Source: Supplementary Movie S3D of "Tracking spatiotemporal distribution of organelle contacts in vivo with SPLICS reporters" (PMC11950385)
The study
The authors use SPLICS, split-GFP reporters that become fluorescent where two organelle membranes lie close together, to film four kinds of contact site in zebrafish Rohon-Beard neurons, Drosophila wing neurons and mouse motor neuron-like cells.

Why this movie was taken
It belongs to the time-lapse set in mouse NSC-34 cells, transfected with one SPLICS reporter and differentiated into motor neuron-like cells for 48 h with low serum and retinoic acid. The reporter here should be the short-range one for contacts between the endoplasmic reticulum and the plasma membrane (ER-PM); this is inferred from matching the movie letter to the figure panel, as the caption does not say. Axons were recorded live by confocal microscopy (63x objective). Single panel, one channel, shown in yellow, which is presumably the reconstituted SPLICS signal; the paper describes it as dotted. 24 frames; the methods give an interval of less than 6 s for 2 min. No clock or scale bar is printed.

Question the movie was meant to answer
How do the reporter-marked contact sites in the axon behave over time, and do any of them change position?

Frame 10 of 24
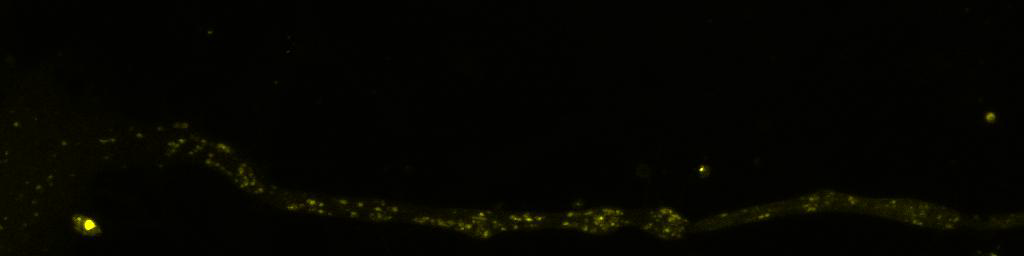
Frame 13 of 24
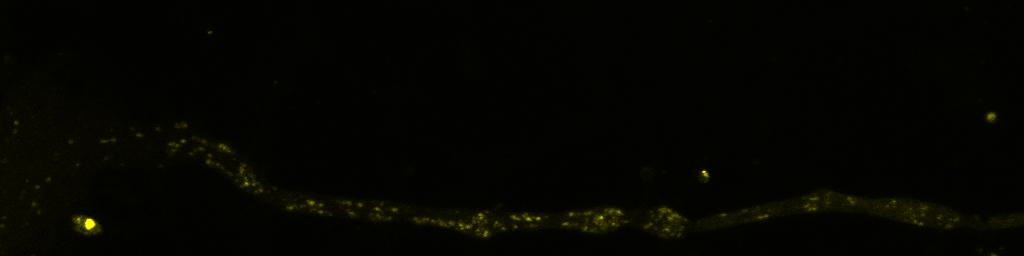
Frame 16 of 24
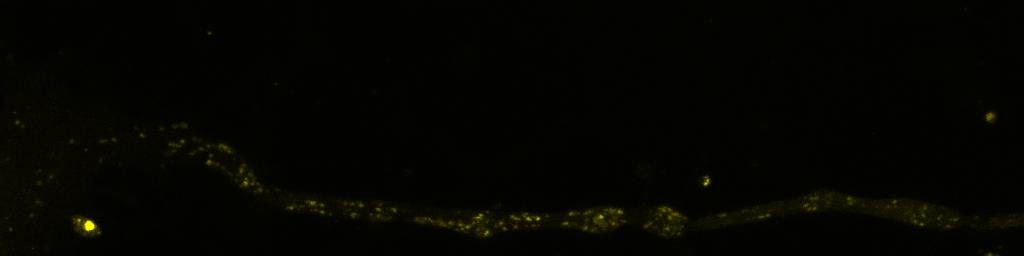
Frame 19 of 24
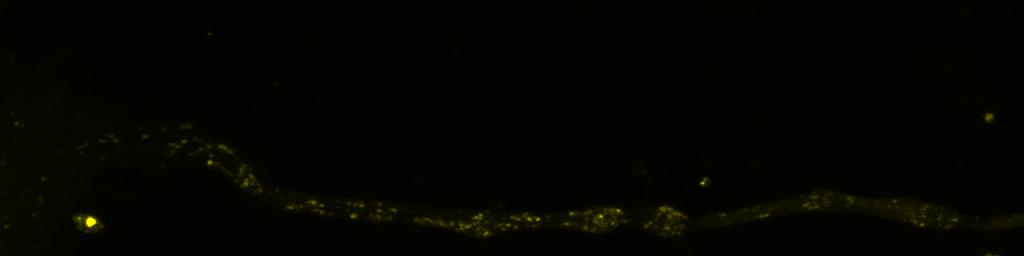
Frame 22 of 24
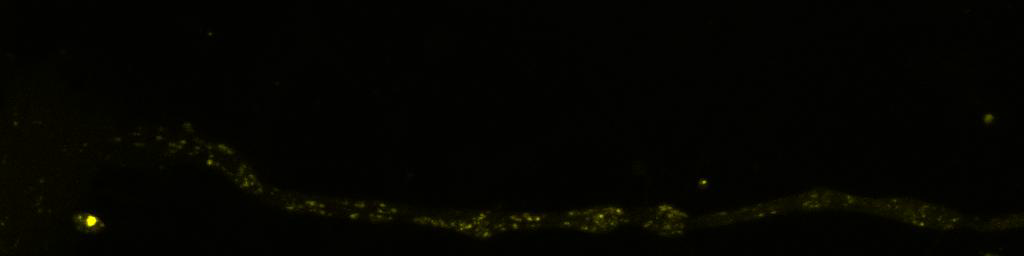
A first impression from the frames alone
A dim dot approaches a fixed dot, pivots around it, pauses, then runs off toward the axon. Seen: a dim dot closes on a stationary dot over about frames 10-15. It swings around to the axon side at short distance and stays there, nearly still, to about frame 20. In frames 21-24 a dot leaves from that position toward the axon, first by about one to two dot widths per frame, then by about three to four, and is streaked in frame 22. The fixed dot stays behind. The earlier notes recorded the approach and pivot but not the departure. Inference: the fixed site may act as a short-lived tether or a track-switching point, where a carrier is held, turned and released onto another microtubule. Passing by chance in projection remains possible, and the last positions are dim.

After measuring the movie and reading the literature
A moving dot skirts a fixed dot, pauses, leaves
Once, in one nerve-like cell, a glowing dot travelled up to a stationary dot, went about a quarter of the way round it while slowing to a halt roughly a micrometre away, and then ran off toward the axon; the path is real, but whether the fixed dot had any part in it is untested.

The cause of this event could not be tested: there are no track or organelle markers, no depth, and one event in one cell. What follows separates the path, which is seen, from its meaning, which is not.

The first reader saw a dim dot approach a fixed dot, swing round it, wait and run off toward the axon. The pixels bear this out. Fits in frames 10-24 give a centre distance falling from 30 to 7 px, holding at 6-9 px for eight frames (about 40 s) while the bearing turns about 87 degrees, then rising to 54 px. The mover is nearly still only in about frames 17-20. Its place is empty in frame 21, and one dot appears at each later place at 11-17 sigma. Drift is at most 0.5 px. The last links are 10-17 px long, so identity at the end is inferred.

Does the fixed dot matter? Evidence points both ways. Against a role: the mover also stopped in frames 1-10 far from this fixed dot; other movers in the cell pause beside a dot in 1 of 8 cases, against 26% of random places; and the dots never come closer than about 6 px, near 1 um if the figure's scale applies. For a role: the same path placed at random stays eight frames beside one dot in only about 1.4-3.8% of trials, depending on mask and brightness, an uncorrected value for an event chosen after viewing; the radius is nearly constant; and the mover's earlier stop was also 7-8 px from a dot, though a faint one. Depth overlap cannot be excluded.

Five other movies could not test repetition, because dots are crowded, confined to thin axons, or slow.

The source paper reports that ER-PM puncta are fast, may be motor cargoes and go both ways. The text read and Figs 5 and 6 show no pause or turn; Fig 6D follows a different dot in what looks like the same cell. The nearest known result is PMC5482975: endolysosomes pause at microtubule intersections and at other vesicles, then pass or switch, with contact at about 250 nm. What is left as new is one such path of a SPLICS dot.

I favour an ordinary run, turn, pause and run beside a stationary dot (about 65%). A physical link through a shared junction, tether or unlabelled organelle stays open (about 27%).

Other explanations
A. The fixed site or something around it holds or steers the carrier (tether, shared track junction, or edge of an unlabelled larger organelle), about 27%. For: near-constant 6-9 px radius over 8 frames, slowing on arrival, 1.4-3.8% post-hoc chance, the mover's other stop also beside a dot. Against: 1 event, 1 um gap, 1 of 8 pauses of other movers beside a dot. Decisive tests not possible here.
B. The departing dot is not the one that paused, about 5%. Against: the site empties exactly as a dot appears 7 px away, and one dot is seen per frame. For: last links 10-17 px, volume halves in f22 and recovers.
C. Drift, noise or compression, under 2%.
D. Different depths overlaid: compatible with the main reading and not excluded. Methods give z-stacks at 0.5 um steps without saying whether time-lapse was projected; debris shows 2-4 spots in a frame, as if passes or slices were combined (inferred).
E. The f22 streak as a real shape, about 1%; motion blur is simpler.

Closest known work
PMC5482975 (opened): nearest. Endolysosomes pause at microtubule intersections and at other vesicles, then pass or switch; 21 of 26 vesicle encounters became passive, one example for 17.3 s, and 23 of 26 moved off-axis past the obstacle. Same: approach, pause, go past, leave. Differs: contact at 249 nm on average, 3D and microtubules measured; here about 1 um, unknown cargo, no tracks, n=1. What is left as new: only that a SPLICS reporter dot shows such a path, once.
PMC10645962 (opened in part): unlabelled cargos jam at intersections and get round blocks.
PMC12937800 (opened in part): pauses can take up to 80% of travel time; attributed to barriers, tethers and opposing motors.
PMC8316374 (abstract opening only): SNX19 tethers endolysosomes to ER and lowers motility.
PMC11950385 (source, opened): motility of the same reporter; no pause analysis in the parts read.
PMC7699637, PMC5988678 (abstract openings only): SPLICS reporters.

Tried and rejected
Global drift. Departing dot as noise or another dot (not fully excluded). General tendency to pause beside dots: 4 of 11 pause segments vs 26% random, but 3 of the 4 are this mover; without it 1 of 8. Varying the step limit (2.5-3.5 px) and radius (8-11 px) leaves 0-1 of 8-9 for other movers. Treating the first stop as neighbour-free: wrong, a faint dot lies 7-8 px away, although the longest run strictly within 9 px there is 5 frames, versus 8 for the event. A second meeting inside S3D (f4-9, near (36,188)): the dots touch and identities cannot be kept. Shared jitter of the pair during the pause: too few frames to tell. Other movies: unusable.

